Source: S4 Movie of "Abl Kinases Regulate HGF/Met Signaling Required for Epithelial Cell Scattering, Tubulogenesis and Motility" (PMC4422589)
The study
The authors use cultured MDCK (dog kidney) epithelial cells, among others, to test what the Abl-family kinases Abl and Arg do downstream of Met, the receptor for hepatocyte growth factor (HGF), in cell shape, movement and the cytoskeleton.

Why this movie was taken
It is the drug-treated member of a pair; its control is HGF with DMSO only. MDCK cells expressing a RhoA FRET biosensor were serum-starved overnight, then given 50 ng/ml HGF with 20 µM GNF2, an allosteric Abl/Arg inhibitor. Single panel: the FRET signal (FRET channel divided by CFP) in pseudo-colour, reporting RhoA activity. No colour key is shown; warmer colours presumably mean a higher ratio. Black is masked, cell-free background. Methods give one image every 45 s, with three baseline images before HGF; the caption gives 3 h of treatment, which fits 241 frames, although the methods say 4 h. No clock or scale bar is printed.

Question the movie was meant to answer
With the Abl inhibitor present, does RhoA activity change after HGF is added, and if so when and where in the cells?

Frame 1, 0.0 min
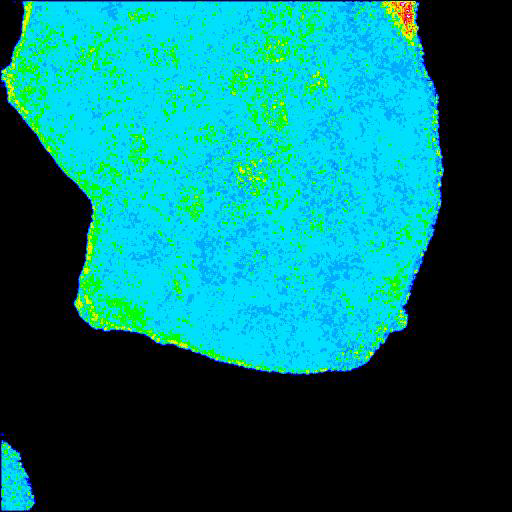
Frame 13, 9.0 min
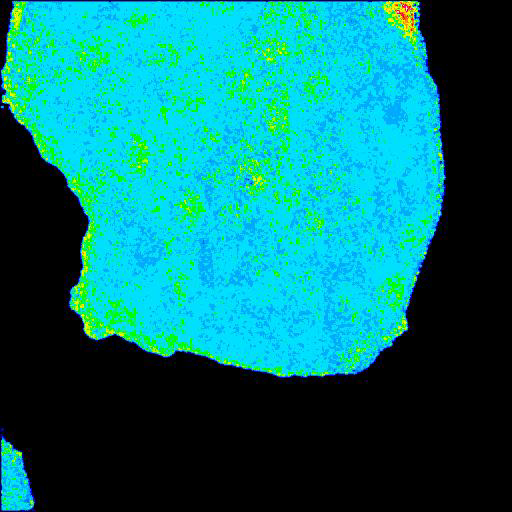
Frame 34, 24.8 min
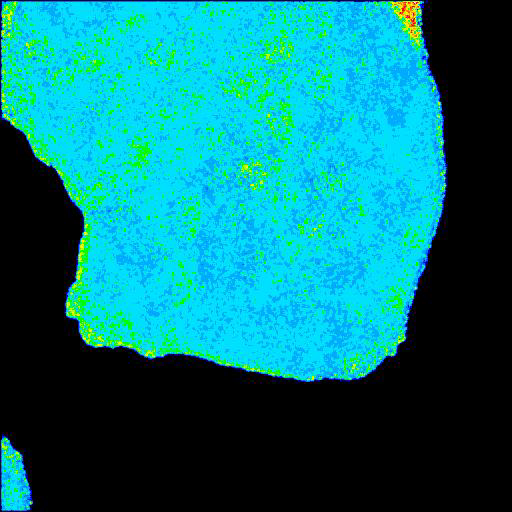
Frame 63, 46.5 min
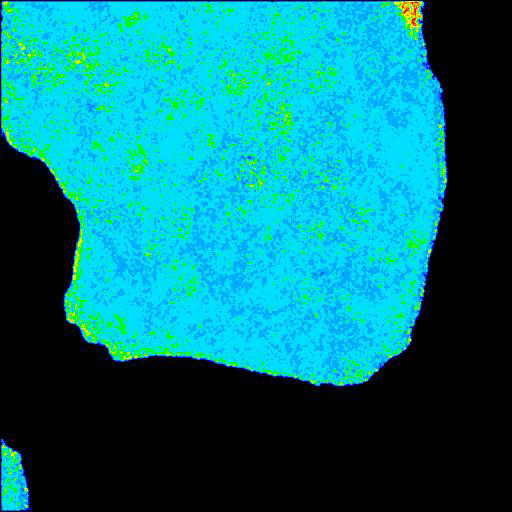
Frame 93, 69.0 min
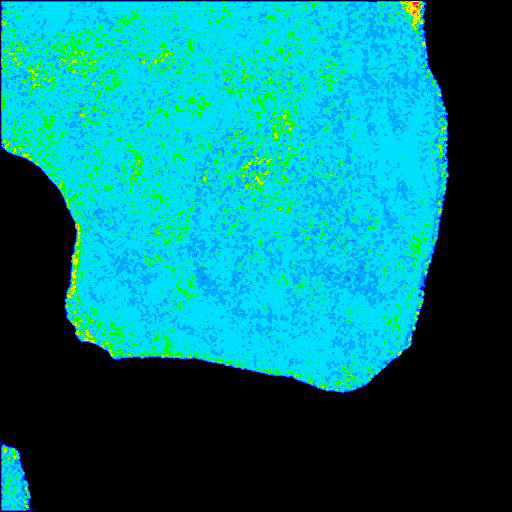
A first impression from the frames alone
The island spreads after HGF without a sustained island-wide RhoA rise. Frames: the sheet gains area, fastest in the first 25 min and levelling off near 115 min, while the interior ratio never stays above its pre-HGF level. Known: HGF/Met can drive Rac- and Arp2/3-based protrusion, and the paired DMSO movie shows an interior rise from about 15 min. Inference: Abl/Arg inhibition separates spreading from the RhoA response, so RhoA activation is not needed to start this spreading. This answers the movie's question, so it is important but not unexpected.

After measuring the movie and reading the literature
Drug-treated cell island spreads weakly without RhoA rise
In one island of kidney cells given the growth factor HGF with an Abl inhibitor, the edge crept out by about 12% in area while the RhoA signal never stayed above its starting level, but this island spread far less than the three others filmed, and no HGF-free island was filmed to show that HGF caused the movement.

What cannot be tested comes first. There is one GNF2 island, no HGF-free or GNF2-only island and no raw channel, so neither HGF nor Abl can be shown to cause what is seen.

What is seen agrees with the first reader. The island gains 12% in area, quickest at first, half by about 31 min and 90% by 107 min. Left, bottom and right margins advance while interior texture barely shifts. The interior ratio never settles above its three-frame baseline: the best later 8-frame mean is 4.99 against 4.97, and it ends near 4.66. Nor does the advancing rim warm: of 18 sectors that moved out, 3 warmed and 4 cooled. The same measures find interior rises in S1 and S3 and rim warming in all three other movies, so they are not blind.

The inference is weaker than the observation. Spreading is not spared: mean edge advance is about 11 px, against 29-62 px in the other three. Those three also had warmer rims within a few frames, briefly in S3 and lastingly in S1 and S2, so the slowest island is also the one without a rim rise. That fits a contribution of rim RhoA to full spreading. Basal RhoA could also be permissive. Untreated MDCK islands can expand too.

In 3 of 3 other movies, area has grown before the interior rise is sustained, at every threshold tried, though the onset time depends on threshold. So the interior rise does not seem to start spreading even without GNF2.

The ratio has its own problem: a uniform step down at 24-29 min in 124 of 124 blocks, also visible in the paper's plot. If instrumental, it hides a later transient rise of about 0.16 step; the flat ratio of the first 24 min, when spreading is fastest, is untouched.

The paper already plots the ratio half: S4 Fig B shows GNF2 falling and DMSO rising. In the passages read it does not measure area or say that spreading continues. It does say that PAK activity is needed for HGF spreading of these cells, and shows GNF2 and a ROCK inhibitor removing actin bundles alike. A Rac/PAK spreading arm beside a Rho contractile arm is thus the expected reading; its primary paper could not be opened.

Observation confirmed in one island; inference partly supported; a modest new case of a known kind.

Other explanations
1. Basal or medium-change spreading not caused by HGF (about 30%). For: it is small, present from the first frames after baseline, and untreated MDCK islands also expand into free space, more slowly than with HGF (PMC5379206, after removing a mask). Against: it decelerates towards a plateau as the HGF islands do (90% at 107 min against 58-77 min). Not testable without vehicle.
2. A modest RhoA rise hidden by an instrumental step (about 15%; can coexist with the best explanation). For: abrupt drop in 124 of 124 blocks, then a climb; corrected peak +0.17 step; S3 has its own abrupt dip near frame 11, and Figure S4B shows both. Against: even corrected the core ends below baseline and stays far below S3's +0.79. It could not explain the flat ratio in frames 4-33, before the step.
3. Masking, drift or focus artefact for the area gain (under 5%): edges advance on three sides with stable interior texture, and no consecutive frames are identical.
4. GNF2 colour, fluorescence or bleaching causing the late ratio decline (cannot tell): the late fall covers 95% of blocks and no raw channels exist. It bears on the level, not the spreading.

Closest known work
Nearest opened: PMC4422589 (source): same movie and ratio curve, and the statement that PAK activity is needed for HGF spreading. Left as new: only the area measurement and the rim-by-sector result in one GNF2 island.
PMC5379206 (opened, passages): HGF makes MDCK islands expand faster, through larger cell area, untreated islands also expand, and traction shows no apparent change; I saw no Abl inhibitor or RhoA sensor in the passages read.
Reference 34 of the source: from memory the MBoC 2000 paper separating Cdc42/Rac/PAK-dependent colony spreading from Rho-kinase-dependent dissociation. Tried as PMC14890, not in the collection; a lead only, but it would be the closest known kind.
de Rooij 2005, actomyosin contraction in scattering: lead from memory, tried as PMC2171888, not in the collection.
PMC3817791 (not opened, abstract opening only): Rac in fibroblast migration and spreading; different system.

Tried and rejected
Drift as the source of area gain: rejected by edge positions and texture registration. Repeated frames: none. Defocus or shift at the 25 min step: no shift (about 0.05 px) and no change in fine noise, so its cause stays unknown. Sector-by-sector correlation of advance with rim warming: -0.02 (GNF2), 0.19 (S3), 0.29 (S1), 0.58 (S2); some non-advancing sectors lie on the frame border, so these are weak and not relied on. Colour scales: S3 and S4 share a key, S1 and S2 use 0-6.3, so steps compare only within a pair. Area comparison with S3 is approximate: a neighbour joins at the top and the islands are cut by the frame. Literature: 8 searches, none returned a GNF2 spreading/RhoA separation.

